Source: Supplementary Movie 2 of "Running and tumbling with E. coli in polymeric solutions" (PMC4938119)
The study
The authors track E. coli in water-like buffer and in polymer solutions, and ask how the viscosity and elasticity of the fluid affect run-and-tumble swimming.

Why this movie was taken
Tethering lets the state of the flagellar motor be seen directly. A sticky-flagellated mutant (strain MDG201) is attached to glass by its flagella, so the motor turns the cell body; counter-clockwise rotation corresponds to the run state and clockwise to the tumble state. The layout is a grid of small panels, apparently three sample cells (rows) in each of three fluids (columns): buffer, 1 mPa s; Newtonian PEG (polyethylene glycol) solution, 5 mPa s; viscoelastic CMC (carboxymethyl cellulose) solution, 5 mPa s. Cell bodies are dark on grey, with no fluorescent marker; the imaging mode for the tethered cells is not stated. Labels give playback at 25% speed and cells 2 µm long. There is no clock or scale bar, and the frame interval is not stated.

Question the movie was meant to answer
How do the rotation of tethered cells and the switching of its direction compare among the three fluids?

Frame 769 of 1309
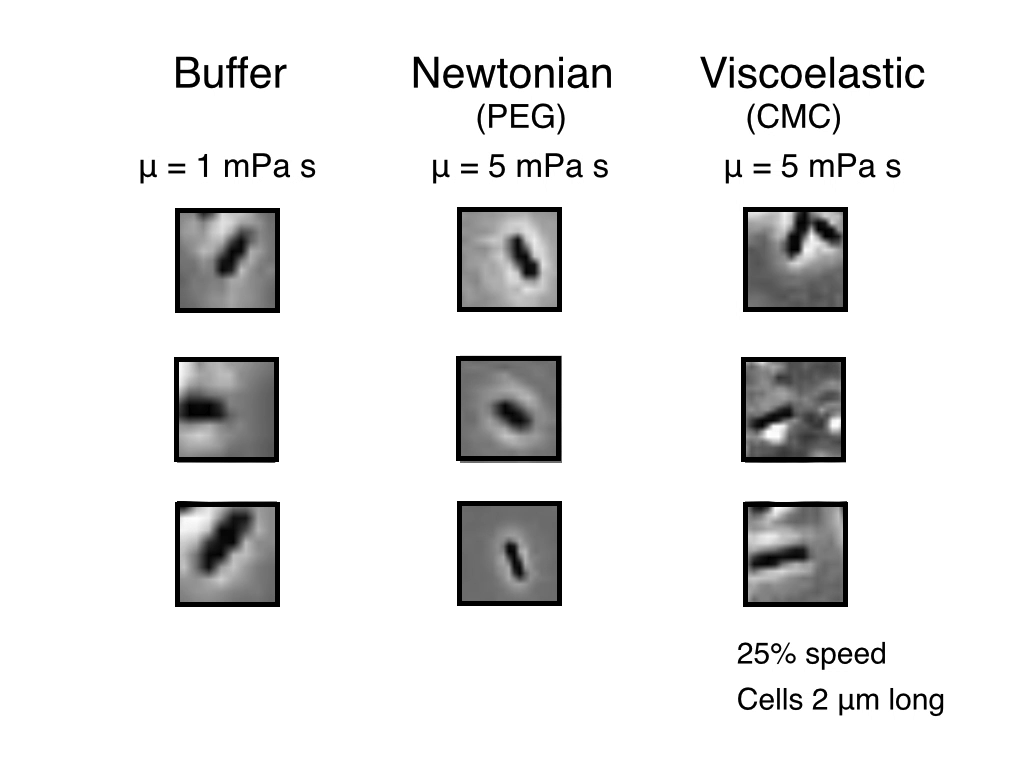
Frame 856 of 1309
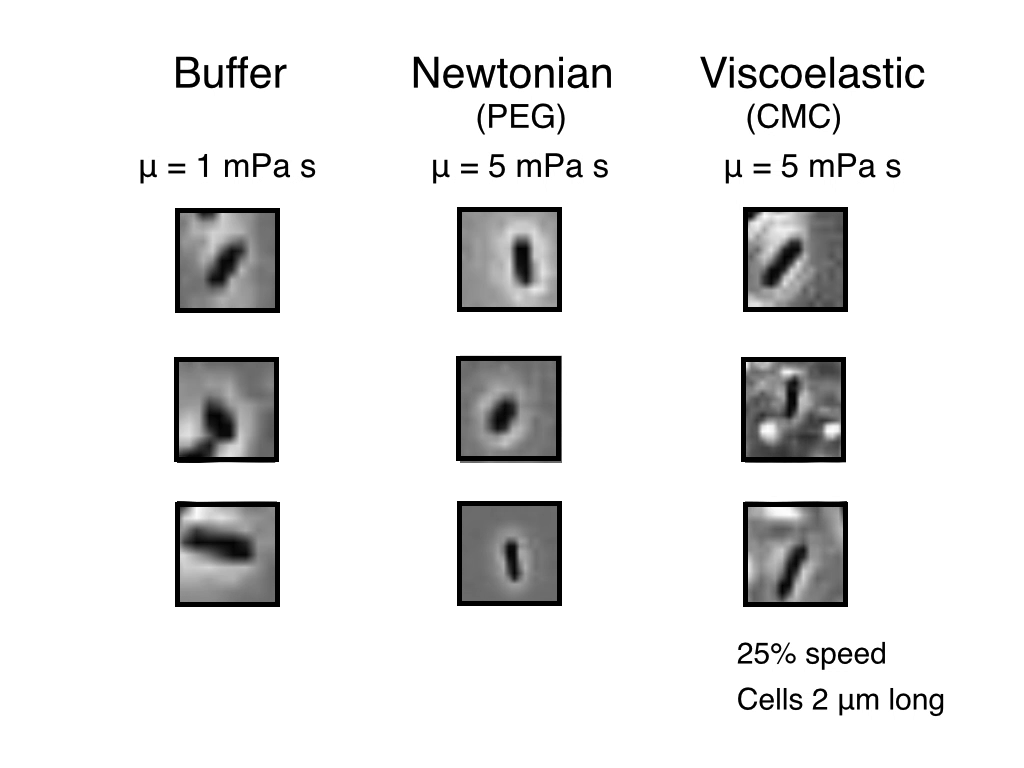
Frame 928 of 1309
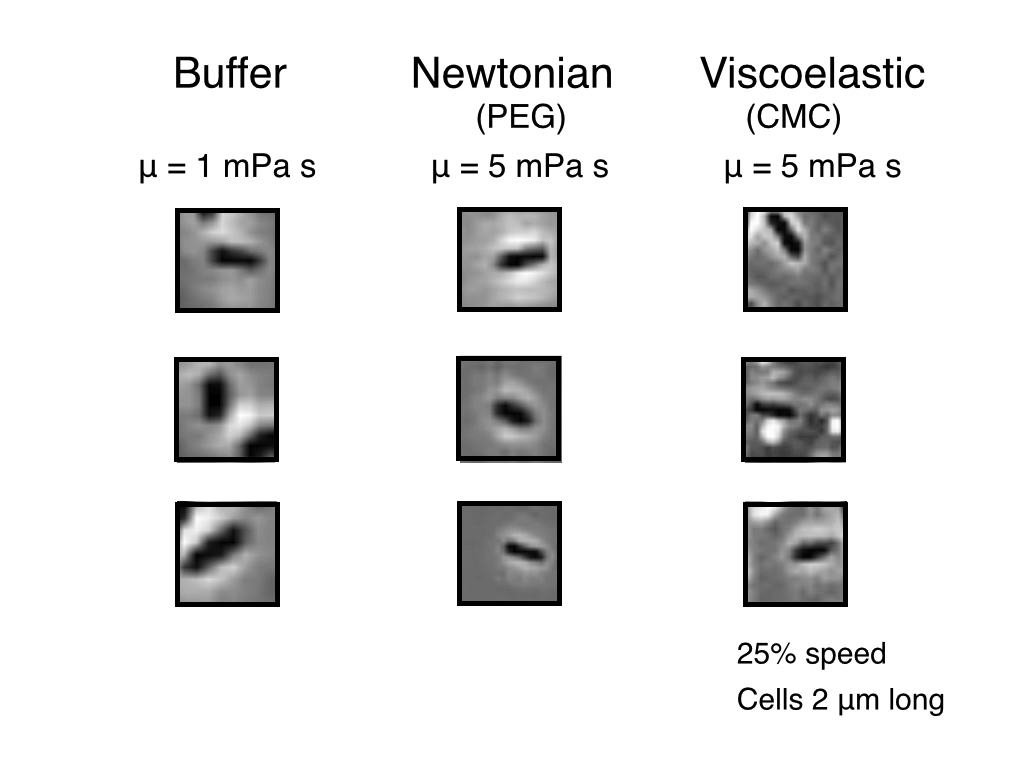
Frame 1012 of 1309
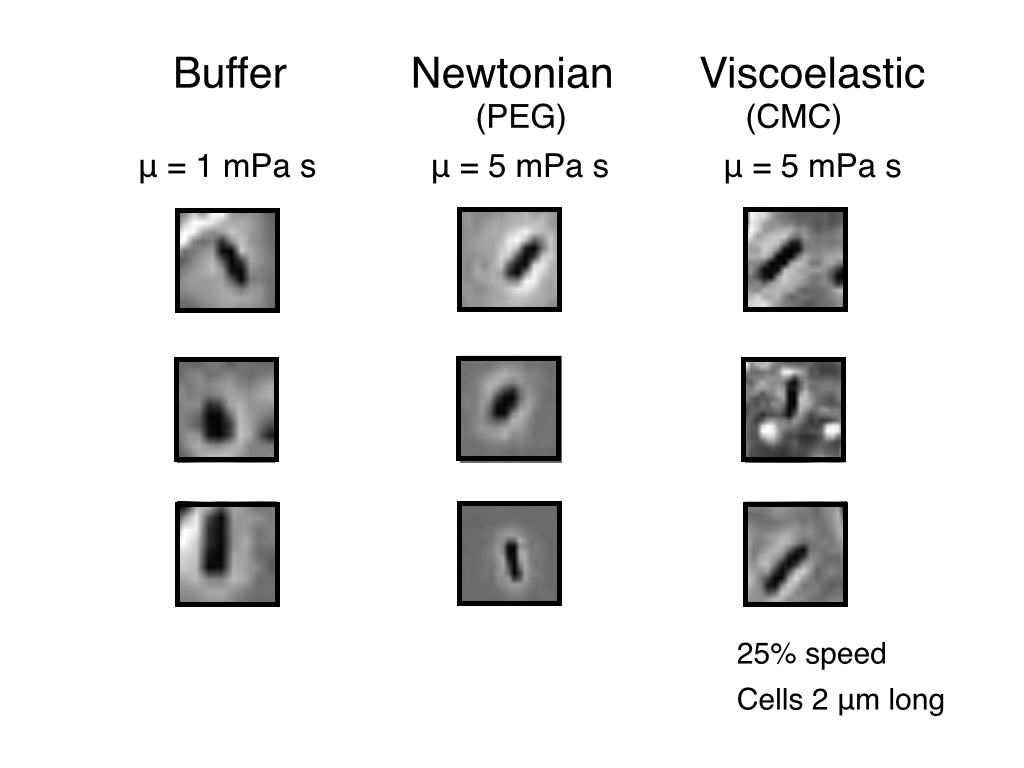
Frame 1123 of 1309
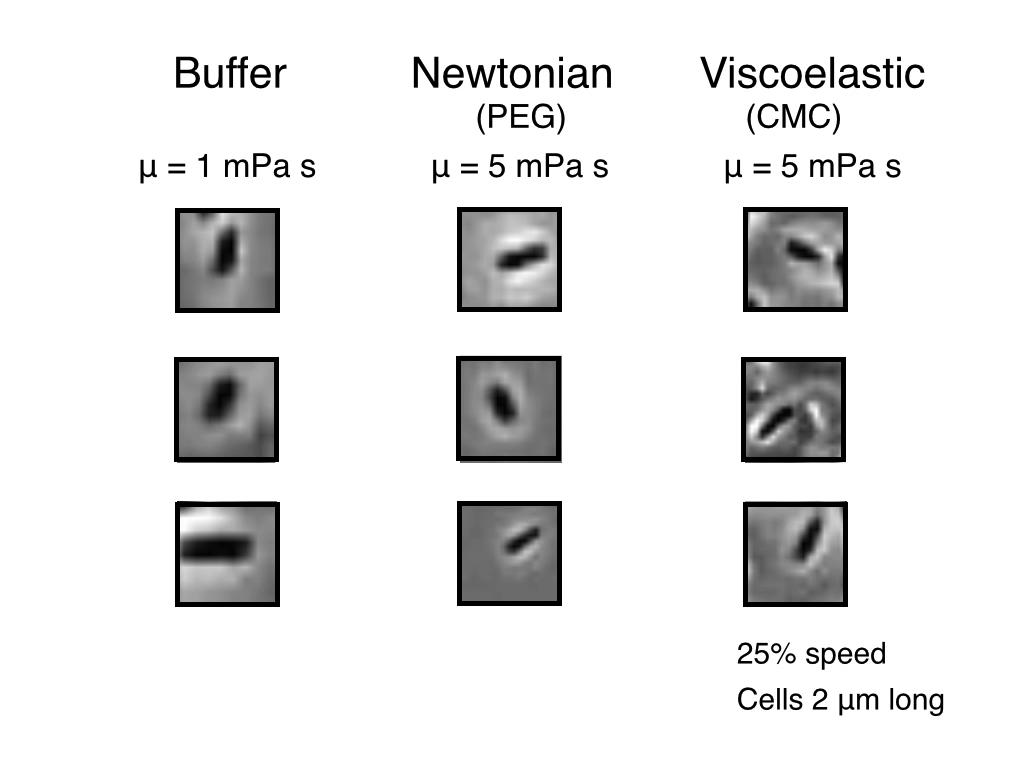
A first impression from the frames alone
A neighbour's counter-clockwise path may reveal the hidden rotation direction of the middle buffer cell. Seen: a second body is at the upper left at frame 821, lower left to below at 856-858, below and to the lower right at 895-933, and on the right to lower right at 970-1012. That order is counter-clockwise about the tethered cell. The cell's own direction could not be read because it moves about a quarter-turn per examined sample and looked mostly clockwise. Inference: if the rotor's flow or contact carries the neighbour, the motor is mainly counter-clockwise (run state) and the apparent clockwise sense is an aliasing effect. Own swimming or drift could give the same path.

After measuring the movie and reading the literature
Passing neighbour cannot settle a tethered cell's rotation direction
In one movie panel a second bacterium swings counter-clockwise about two-thirds of the way round a tethered, spinning E. coli, but it then stops while the spin as sampled goes on unchanged, so its path cannot tell us which way that cell's motor turns.

The test that would settle this, the direction of the cell at full frame rate, could not be run: only every third file frame is available. What follows rests on one event beside one cell.

The path is real. A second bacterium enters the middle buffer panel from the top at about frame 802 and goes upper left, left, bottom and lower right, about 233 degrees counter-clockwise by frame 949. More than half of the sweep takes about 40 frames. The neighbour then stays near one angle, shifts a little, and sits on the right until it fades at about 1036.

The tethered cell does not share this rhythm. Its mean step stays between -94 and -109 degrees, apparently clockwise, whether the neighbour moves or not, and the two are uncorrelated (r = -0.04, p = 0.77). If steady rotor flow alone carried the neighbour it should keep going, unless it stuck to the glass, which I could not test. A swimmer that passes and lodges is the simpler account, but it is an inference. While parked, the neighbour's outline does vary with rotor phase, so contact or flow is not excluded; neither is halo overlap.

Can a bystander show motor direction? The paper's Figure 6 has one DNA molecule carried counter-clockwise round a counter-clockwise cell. In Movie 2, two neighbours sweep, and both go counter-clockwise; the other one is beside the top CMC cell, read as mainly counter-clockwise. But six other neighbour episodes show no circling, the CMC neighbour's motion is not significantly tied to its rotor (r = 0.19, p = 0.20), and it barely advanced during a long counter-clockwise spell. That is no calibrated gauge.

The first reader is right that direction is ambiguous. This is the one panel of nine that looks mainly clockwise; minus 95 and plus 265 degrees per sample cannot be told apart. The majority in the other panels and a reversal-step test lean towards aliasing. Against it, aliasing would make this cell 2.7 to 3.9 times faster than its two buffer companions as read, and a cell on the opposite glass or with a clockwise-biased motor would look the same. Speed symmetry first seemed to favour aliasing, but less so after ambiguous steps were left out. I rate the two about even.

So the observation stands; the inference does not follow from it. The principle is already in the source paper, for DNA. Decoding all frames may settle the direction, if they are separate source frames. The middle CMC panel is a repeated 78-frame clip, so its reversals are copies of a few events.

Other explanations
Direction of the motor (probabilities are judgements):
1. Truly CCW, aliased by one turn (+265 deg or so per 3 frames): about 42%; together with carriage by the rotor: about 18%. For: 8 of 8 other panels are mainly CCW as sampled; if CMC speeds of 45-52 deg are scaled by the 5-fold viscosity change, 230-260 deg is allowed. The reversal-step test leans this way. Speed symmetry is only weak support: read directly, minority/majority is 133/95=1.4, but falls to about 1.1-1.3 when ambiguous steps above 150 deg are left out, close to the 0.8-1.24 of six other panels. Against: it makes this cell 2.7-3.9 times faster than its 2 buffer companions as read (99 and 68 deg).
2. Truly clockwise in the image (about 43%): clockwise-biased motor, cell on the opposite glass surface, or mirrored clip. For: 95-100 deg per step is like the bottom buffer cell. A swimmer on the opposite surface would also circle in the reversed sense (established knowledge). Against: 0 of 8 other panels are mainly clockwise; no information on which surface.
3. Other number of hidden turns: about 15%.
For the neighbour: carriage by flow against own swimming, above. Splice or loop artefact: unlikely, none found in this panel.

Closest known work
Nearest: PMC4938119 (source; passages, Figs 4 and 6 and whole supplement seen). Same: an object beside a tethered rotor goes round it, there in the rotor's sense. Differs: passive DNA, a strain that only runs, known direction; here a bacterium, unreadable direction, and it stops. Left as new: one sighting of a second cell on such a path, with no mechanism shown.
PMC4438609 (opened, passages): E. coli near walls turn in a fixed sense by themselves (clockwise at no-slip, CCW at perfect slip). Differs: no rotor.
PMC6079164 (opened, passages): tethered E. coli turn about equally fast both ways (CW/CCW slope 0.956; means 4.33 and 4.46 Hz). Used as a yardstick; no neighbour.
PMC10336088 (not opened, abstract opening only): hydrodynamic coupling of artificial micro-rotors.

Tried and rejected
Full-rate direction: not possible, viewer snaps to every 3rd frame and the main file cannot be reopened. Odd/even step alternation as a sign of duplicated source frames: none. Motion blur: fast and slow frames alike in control cells too, so not informative. Speed variability: fits both readings. Reversal-step test: middle buffer cell +0.7 log units for direct; direct controls +3.9 to +47, forced-alias controls -3.4 to +3.4. It leans towards aliasing, against a direct clockwise reading, but assumes the other panels are read correctly. CMC neighbour against rotor: r=0.19, p=0.20; it hardly moved in the first clockwise spell (307-334) but also crept at only 0.08 deg/frame in the following CCW spell, 343-500, which speaks against simple carriage. Speed asymmetry as evidence for aliasing: weakened by recount. Top PEG panel: tether near the centre, direction may swap ends; left out of speed ratios. Middle CMC panel: looped with fixed debris, left out of the neighbour count.

